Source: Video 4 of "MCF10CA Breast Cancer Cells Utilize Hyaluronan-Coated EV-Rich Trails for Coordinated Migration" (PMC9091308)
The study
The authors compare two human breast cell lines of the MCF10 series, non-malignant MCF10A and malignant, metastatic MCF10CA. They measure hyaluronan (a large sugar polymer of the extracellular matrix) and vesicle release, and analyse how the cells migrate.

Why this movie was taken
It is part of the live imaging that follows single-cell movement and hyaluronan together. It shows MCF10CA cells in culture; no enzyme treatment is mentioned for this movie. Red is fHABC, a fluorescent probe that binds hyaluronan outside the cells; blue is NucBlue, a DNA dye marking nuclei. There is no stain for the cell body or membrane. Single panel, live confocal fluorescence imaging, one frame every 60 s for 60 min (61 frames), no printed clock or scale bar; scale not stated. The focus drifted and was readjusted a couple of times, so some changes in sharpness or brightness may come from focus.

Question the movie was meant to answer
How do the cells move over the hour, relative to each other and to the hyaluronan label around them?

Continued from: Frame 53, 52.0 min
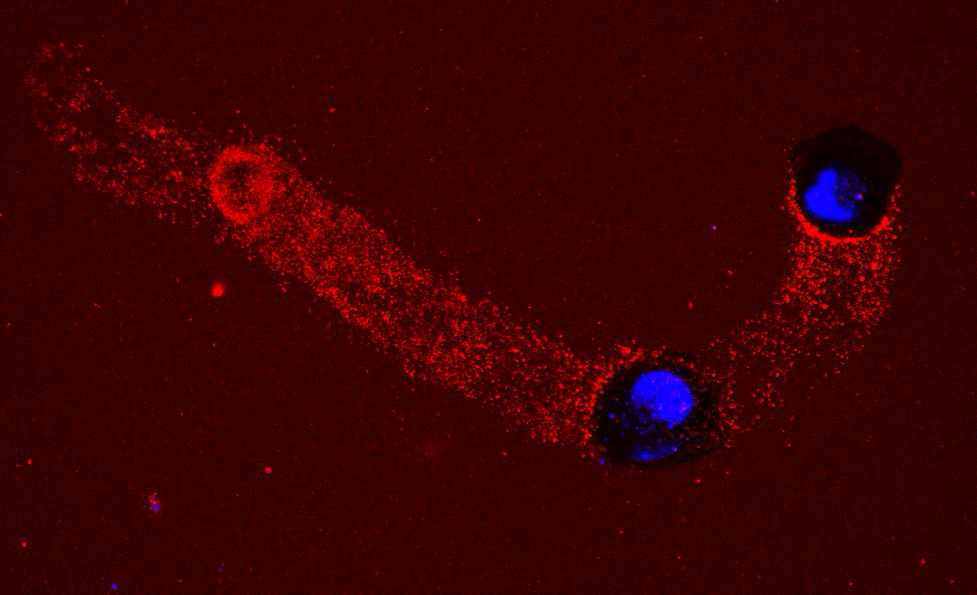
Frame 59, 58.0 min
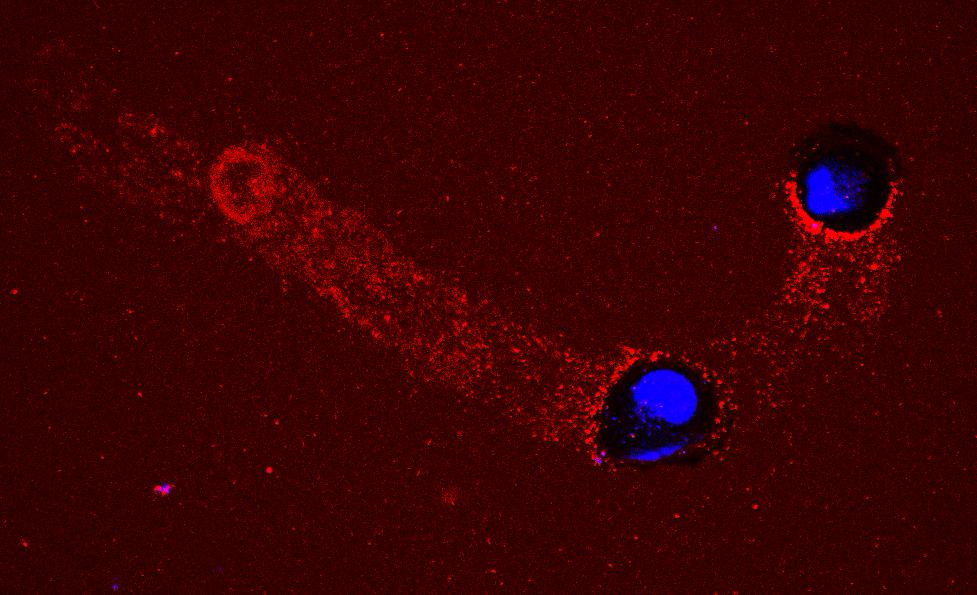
The MCF10CA cells continue to creep, but this interval mostly shows how their coats are arranged in height. The upper cell's hyaluronan-lined rear edges forward by about 4% of its length and its front by slightly less, so retraction still leads a little. The middle cell's round nucleus and trailing margin shift barely, along the sparser track.

As focus rises, the anchored track dims, most at its far end, while the coat thickens up the upper cell's flanks and granules line more of the middle cell. The upper cell's lamella, probably thin, fades to a faint crescent ahead of its rounder body. The middle cell's flattened DNA body brightens again, supporting my view that it lies higher than the cell base and had not lost DNA.

The hyaluronan clump that blurred at 52 min probably returns as the two-lobed one. It sharpens and blurs repeatedly but keeps drifting the same way, another third to half of a cell diameter, so it is moving with the medium above the deposit.

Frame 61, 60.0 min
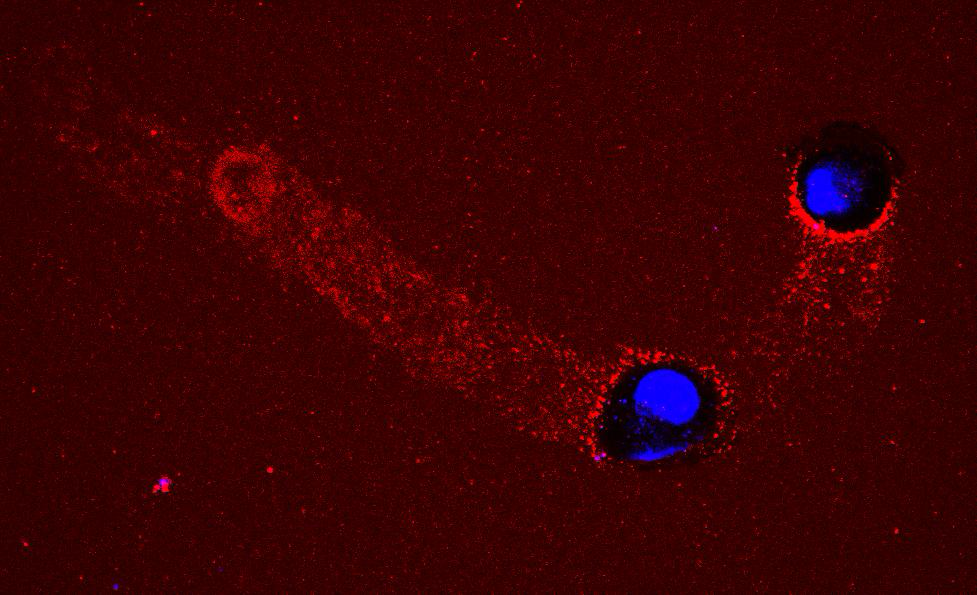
Neither MCF10CA cell migrates measurably in these last two minutes; the nuclei and the upper cell's hyaluronan-lined rear stay within a hair of their places. The anchored tracks dim further and granules ring the middle cell more completely, while the dark foot at its lower edge shrinks, as expected if focus is still rising above a thin base. The upper cell's forward crescent looks slightly broader and more lobed, which may be brief lamellar ruffling, but the gain is too small to call protrusion. The two-lobed clump is gone by 59 min, having drifted out of the plane or away.

Over the hour, each cell crept roughly a third of its length, the upper one away from its track and the middle one from the long track onto the sparser one, while the deposit stayed put. The upper cell's rear kept a nearly constant pace, about 0.6% of its length per minute, without bursts or pauses. The gap between the nuclei grew by about a tenth. At that pace a track about six cell lengths long would take many hours, so it probably records much earlier or faster migration. Which cell laid the long stretch remains unknown; both may have used the same path.

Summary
MCF10CA cells carry a hyaluronan coat and appear to leave part of it on the substrate as they crawl. At 0 min, fHABC shows a granular track about six cell lengths long behind the middle cell and a sparser one between it and the upper cell. Over the hour each cell creeps by roughly a third of its length. The upper cell's rear moves at a nearly constant 0.6% of cell length per minute and its front slightly slower, so the cell shortens a little.

The upper cell keeps dense hyaluronan at its rear and a hyaluronan-poor front, probably a lamella. Ground beneath its rear looks bare with the substrate in focus (14 min) but holds fixed granules once the rear has passed (36, 48 min). This favours deposition by retracting membrane as coat or vesicles, although the probe may not reach all hyaluronan under a cell. Part of the coat travels with the cell: a double-positive speck in the rear coat keeps pace with it from 8 to 60 min.

The middle cell leaves the long track and crawls over the sparser one. Granules under its front, and by 44 min under its nucleus, keep their 0 min pattern, so it neither drags nor clears them there. Track fading (11, 60 min) and recovery within one minute (14, 36 min) reflect focus, not hyaluronan turnover.

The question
Partly answered. Both cells creep slowly and persistently while the deposit stays fixed; 14, 25, 36 and 48 min, just after refocusing, show this best. The upper cell moves away from its track, and the middle cell moves onto the track between them. They do not converge: the gap between their nuclei grows by about a tenth. In these cell lines, followers are reported to use hyaluronan trails, an effect lost with hyaluronidase (PMC11763598). The middle cell's path fits that, but one cell on one track cannot show guidance, and which cell laid the long track remains unknown. The movie has two cells, drifting focus and no membrane stain, and cannot show that hyaluronan drives migration.

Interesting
1. The nucleus-free hyaluronan ring keeps its place and shape all hour. It could be the footprint of a cell that paused or rounded, or a cell remnant. I am unsure. Membrane dye, z-stacks and earlier imaging would distinguish these.

2. The middle cell's flattened DNA body shifts over the hour in the same direction as the round nucleus, though less far, which favours one binucleate or fragmented-nucleus cell over a stationary neighbour. Moderate confidence; two adherent cells remain possible. Membrane and lamin staining would tell.

3. Some bodies positive for both NucBlue and fHABC ride with the cells: one on the upper cell's flank (from 6 min, dim after 36 min), one in its rear coat, and one at the middle cell's trailing edge (60 min). They could be DNA-carrying vesicles or debris trapped in coat. Low confidence. The double-positive spots over the middle nucleus (44 to 52 min) are different: mostly track granules beneath it. DNase and hyaluronidase treatment, with vesicle markers and z-stacks, would test this.

